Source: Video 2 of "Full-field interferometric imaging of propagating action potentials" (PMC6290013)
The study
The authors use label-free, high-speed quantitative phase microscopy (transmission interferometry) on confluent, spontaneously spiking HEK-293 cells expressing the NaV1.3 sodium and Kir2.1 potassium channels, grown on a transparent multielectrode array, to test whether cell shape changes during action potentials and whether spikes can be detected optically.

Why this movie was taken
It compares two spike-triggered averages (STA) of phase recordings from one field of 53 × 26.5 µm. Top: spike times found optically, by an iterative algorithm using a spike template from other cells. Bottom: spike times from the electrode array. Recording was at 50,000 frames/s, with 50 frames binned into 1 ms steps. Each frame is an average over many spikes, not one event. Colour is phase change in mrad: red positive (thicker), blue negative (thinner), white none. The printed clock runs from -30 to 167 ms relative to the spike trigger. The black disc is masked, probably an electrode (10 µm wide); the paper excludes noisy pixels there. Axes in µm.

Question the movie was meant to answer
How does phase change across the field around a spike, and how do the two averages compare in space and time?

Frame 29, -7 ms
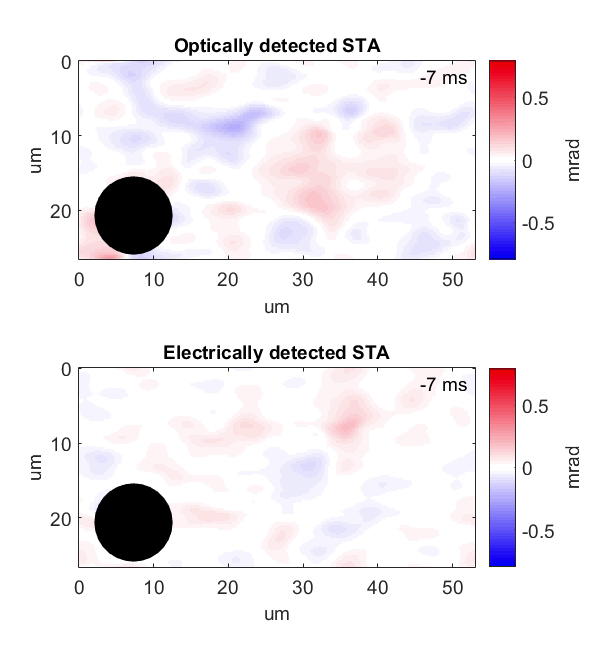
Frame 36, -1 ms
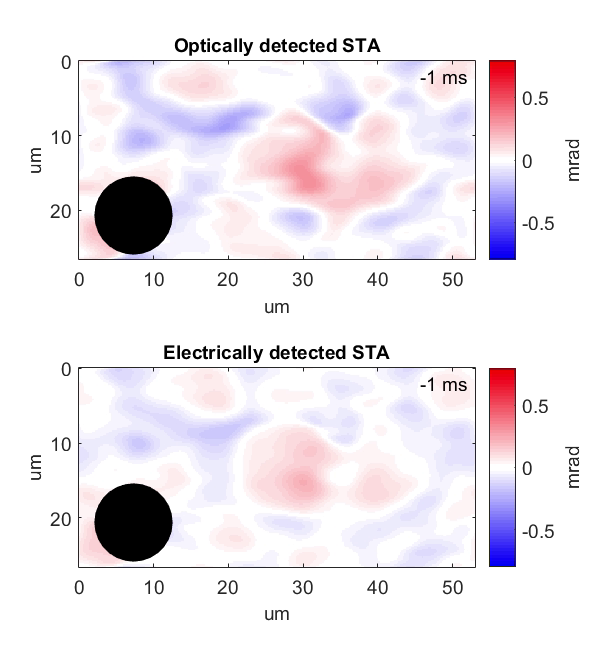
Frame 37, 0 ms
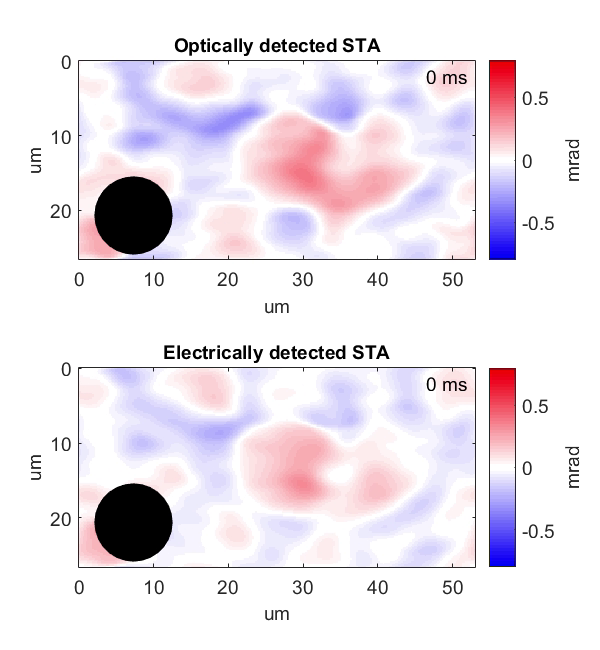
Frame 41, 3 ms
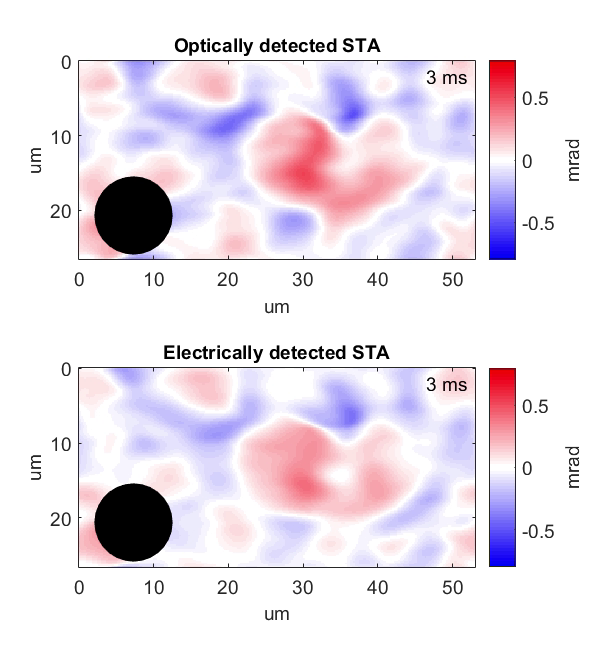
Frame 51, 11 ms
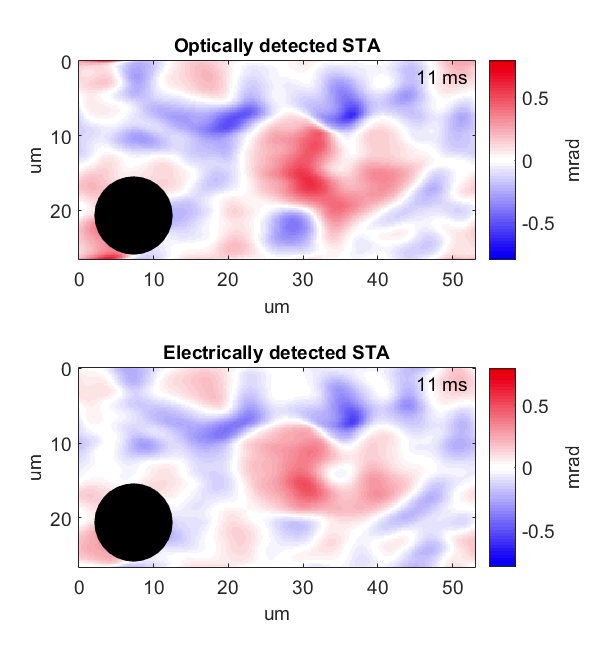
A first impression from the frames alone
A motion of about 28 ms period stays in phase through the average and appears at the field border as well as at the cell margin. Seen: thickening at the margin beside the notch is strong near 3, 32, 60, 88, 116 and 144 ms optically. A strip at the field border beside the electrode, not discussed in the notes, thickens near -14, 15, 43-48, 75, 102, 128-133 and 156 ms, so roughly in antiphase. The electrical average shows a weaker margin rhythm 3-4 ms later. Inference: this looks like a small rigid shift of the sample or image at about 35 Hz, sharpest at steep phase gradients. What is unexplained is why it survives averaging: either few sweeps were averaged, the triggers prefer one vibration phase, or spike timing is itself linked to the motion. The roughly 115-120 ms spike interval is close to four cycles, which may be coincidence.

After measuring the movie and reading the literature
A 35 Hz shake of the image survives averaging
A tremor of about 35 cycles per second remains in a movie averaged over many cell spikes, and its pattern looks like the image sliding slightly, so it is probably leftover instrument vibration rather than cell activity.

The raw sweeps, spike times and static phase image are not available, so the cause below is inferred from patterns in averaged movies, and one of my own tests of it failed in the second movie.

Spiking HEK cells thicken and thin by a fraction of a milliradian with each action potential. The first reader noticed a faster beat on that slow swell. The beat is there: in both averages of this one field the tallest spectral line is at 35.2 Hz, about 85 times median power. It is nearly one standing pattern, alike in the two averages (r = 0.91), with cell margin and field border in opposite sign. Its size does not step at the spike, so the action potential does not evoke it.

The pattern suggests what it is. Maps at 66, 77 and 134 Hz resemble the 35 Hz map. All six such maps follow the vertical slope of the spike map more than the horizontal; two optical maps at 100 and 120 Hz do the reverse. If the image slides vertically and horizontally, the two kinds of map are two slopes of one hidden phase image, and their cross-derivatives should agree. They do: all six exceed the 99th percentile of 552 control pairs, and four exceed every one. But the pattern is not exclusive to these lines. Seven of 24 control maps show a similar vertical slope, so the shake is broadband or the lines leak.

In Movie 1, with another field, lamp and camera rate, the tallest peak lies at 34-36 Hz in five of five regions once the spike waveform is removed. Most are weak, and the slope pattern did not repeat. That supports a shared frequency, not a shared motion.

Why it survives averaging is not settled. About 2% of a random-phase vibration should remain after 1,584 sweeps. The four-cycles-per-interval coincidence adds nothing at the measured interval and jitter. The observed residual then implies roughly 1 mrad per sweep, above the 0.3 mrad noise quoted by the paper, or half that with a lucky draw. Fewer sweeps, chance, or a phase preference would each do. Selection by the optical detector is not the sole cause, since electrical triggers show the same line.

The paper names mechanical vibration, subtracts the frame mean, and filters its detection trace, but averages unfiltered frames. I saw all five figures; the supplementary noise spectrum could not be opened and may show the line. I rate this a probable, ordinary vibration artefact. In this movie, fine margin structure near 0.1 mrad should not be read as cell deformation without checking for it.

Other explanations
(a) Optical template matching picks a vibration phase: could add to the larger optical amplitude; not the only cause, as electrical triggers give the same line and map in 1 of 1 field, and the optical 35 Hz map barely overlaps the spike-sign map (-0.015; electrical -0.203). Contributor about 10%. (b) Spike timing linked to vibration: untested, needs spike times; the larger-than-typical residual is weakly in its favour, chance or fewer averaged sweeps explain it equally. About 4%. (c) Cell-generated 35 Hz motion: against it are the shared map at 66, 77 and 134 Hz, the signal at field borders, and recurrence at a floating cell and field edges; about 3%. (d) Focus vibration, fringe or Fourier edge effects: not directly tested. Border strips may be amplified by Fourier processing. Two derivative-like directions speak against a purely axial motion; about 12% as main cause of the pattern. (e) Duplicated frames: removed, rejected. (f) The 4-cycles-per-interval coincidence: at the measured 119.2 ms interval and 6.6 ms jitter (derived from rise widths), simulation gives the same residual as random phases (median 0.021-0.022 v 0.021). It helps only for shorter, more regular intervals (113 ms and 4 ms jitter: 0.044). (g) The 4 ms lag as a trigger offset: the paper's mean lag is 3.6% of about 120 ms (4.3 ms), but I measured half-rises 0.35 ms apart and best shifts of 0 ms (rise), -2 ms (second spike), -2.5 ms (whole), -11.5 ms (decay). Unresolved.

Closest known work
Nearest opened: PMC6290013 (source). Same: names mechanical vibration as noise in this instrument and filters it for detection. Differs: no frequency, direction or survival in Video 2 in the parts seen. PMC7803951 ('3D imaging using scanning diffractometry', opened at keyword): says phase imaging suffers vibration noise, in general. PMC7675976 (opened at keywords): finds cell micromotion by spectral and matched filtering; no instrument line in the passages seen. PMC8703719 (opened at keyword 'vibration', no match). Abstracts only, not opened: PMC4894923 (averaging reduces uncorrelated noise), PMC8005914 and PMC7657586 (stability of common-path interferometers), PMC9010453 (microscope vibration as acoustic artefact). PMC7229674 was not in the open collection. Left as new: only the measured frequency and map of an ordinary residual in this one video.

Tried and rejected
Movie 1 gradient test: failed as evidence. Paired |r| was 0.02-0.13, control frequencies 60 and 170 Hz scored 0.08-0.09, and the 35 Hz map did not match other lines (|r| <= 0.19). Band-passed 28 ms spacing at the Movie 1 floating cell: discounted, since the filter favours it; floater and edges did not co-vary (r -0.08, -0.05), and its amplitude was higher after the spike (0.83) than before (0.47) or late (0.47), possibly spike leakage. Uncorrected Movie 1 spectra contain a comb from the two spikes; my spike-waveform removal also removed the 99, 118 and 148 Hz peaks, so it takes out shared vibration too. At the floater, 35.2 Hz (5.4x) is only modestly above another peak at 48.8 Hz (4.1x). Explaining the 4 ms lag by trigger offset: not supported.

